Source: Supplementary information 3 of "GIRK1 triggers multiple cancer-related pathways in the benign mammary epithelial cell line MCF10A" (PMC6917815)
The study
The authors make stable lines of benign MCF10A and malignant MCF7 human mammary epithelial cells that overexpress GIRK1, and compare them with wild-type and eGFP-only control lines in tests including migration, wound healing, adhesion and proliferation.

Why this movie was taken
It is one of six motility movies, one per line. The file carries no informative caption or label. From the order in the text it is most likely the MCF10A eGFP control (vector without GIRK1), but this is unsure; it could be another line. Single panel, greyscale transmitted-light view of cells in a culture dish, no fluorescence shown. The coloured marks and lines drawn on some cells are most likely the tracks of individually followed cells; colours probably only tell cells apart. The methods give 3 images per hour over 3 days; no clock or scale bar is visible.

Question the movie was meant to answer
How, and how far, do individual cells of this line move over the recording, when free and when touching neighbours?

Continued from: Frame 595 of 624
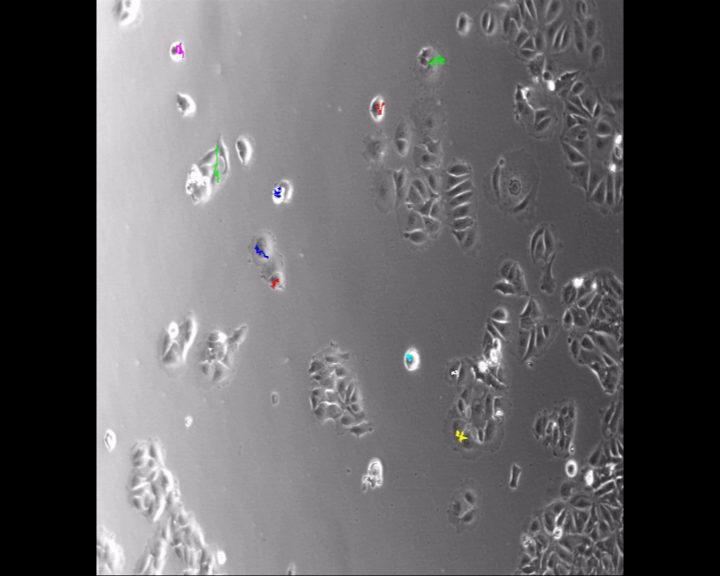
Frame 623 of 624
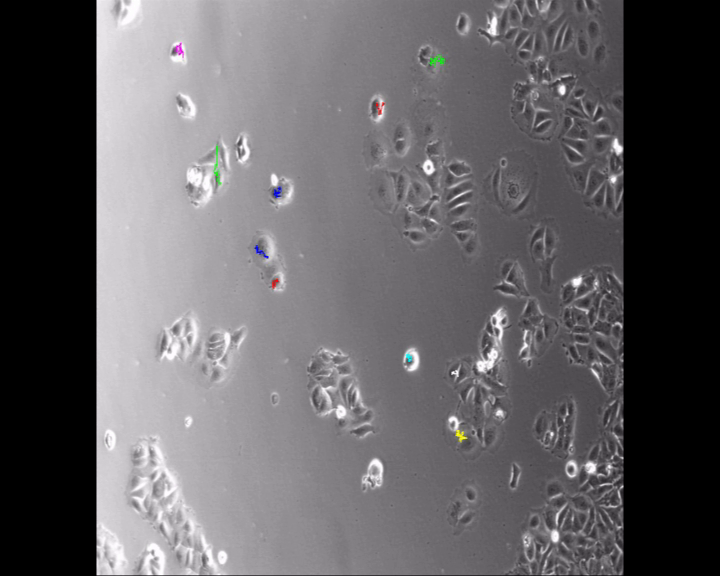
The cells end the movie still cycling between rounding and re-adhesion, and these roundings come in succession within islands. In the compact left-hand island, one margin cell becomes a sphere and soon flattens; a second, at the top, turns into a doublet and flattens later, as a third rounds below. This order fits successive mitoses, though no furrow is resolved. At the tip of the joined islands, a cell shortens, rounds and becomes two small refractile bodies, probably daughters. Another rounds beside the tracked cell in the sheet, keeping a fine strand to its neighbours, probably a retraction fibre or residual junction.

The tracked tall-and-crescent pair becomes one ruffled body with a small bright lobe, so my suggestion of division there is weaker; blebbing or uneven respreading is possible.

Final tracks remain short and doubled back, showing low net motility even in free cells. Contact therefore cannot be the only restraint, but this movie alone cannot show GIRK1's effect.

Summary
These mammary epithelial cells anchor, spread, round up, probably divide, and re-anchor largely in place, so singles and small clusters grow into islands. The file holds about 175 distinct images, each shown three or four times; at three images an hour that is about 58 h, and the hours below assume this. At frame 1, most cells are compact singles or spindles, with a few flat islands. By frame 235 (about 22 h), islands hold more, smaller cells, and most tracked singles have passed through a round, then two-lobed stage, probably cytokinesis. Around frame 401 (37 h), island borders remain dynamic: gaps open between cells, probably under actomyosin tension, and margin cells detach, round and respread. By frame 509 (47 h), spreading and renewed contacts have closed much of the central island's upper gap. By frame 623 (58 h), islands have expanded and several have merged, while tracked cells remain near their origins. Rounding alone is not proof of mitosis, since interphase cells losing adhesion round by a similar path (PMC10165398); rounding followed by two lobes, a thin joining neck or more cell outlines makes it likely here. Island growth probably comes mainly from proliferation and spreading, with some joining by neighbours, rather than long-range migration.

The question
Partly answered. Free cells move little and without persistence: between frames 1 and 623, eight of nine clearly drawn tracks fit within about one compact-cell length. The longest, on the upper left spindle, spans about two, and its first jump came as the cell became two-lobed. Touching neighbours does not make cells travel farther: the tracked cell incorporated into the lower island only shuttles in place (frames 235 to 623). Untracked exceptions exist. A tethered cell pulled away and rejoined (frames 435 to 537), and one small body left its group and went about twelve compact-cell lengths in bouts before reaching the field's edge (frames 485 to 595), though it may be a loose cell or fragment. Two companion recordings of similar-looking cells include single tracks up to about three times the longest here, but their line identities are also unknown. Without a scale bar, confirmed timing or line identity, absolute speed and any GIRK1 effect cannot be given.

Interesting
First, growth is uneven. Islands gain many cells, while a small round cell near the lower right stays compact and single throughout. The tracked cell above the central island also stays compact, yet twice rounds and turns lumpy, clearly two-lobed the first time (frames 41 to 49, then 513 to 527). Weak adhesion, cell-cycle arrest, failed cytokinesis or daughters that never part could explain these cases. The difference is clear; its cause is not. A FUCCI cell-cycle reporter with single-cell lineage tracing would test it.

Second, one cell right of the central island becomes exceptionally broad and thin, with a granular centre and slim cells at its flanks (frames 401 to 623). It may be senescent or polyploid, or simply well spread; my confidence is low. DNA content, senescence-associated β-galactosidase and EdU would distinguish these.

Third, narrow cells form ordered rows, like ladder rungs, at the central island (frames 509 and 623) and in a left-hand group (frame 623). Aligned divisions or tension along borders could produce this. The pattern is clear, the mechanism speculative. Nuclear and membrane reporters, with myosin inhibition or laser ablation of borders, would help.

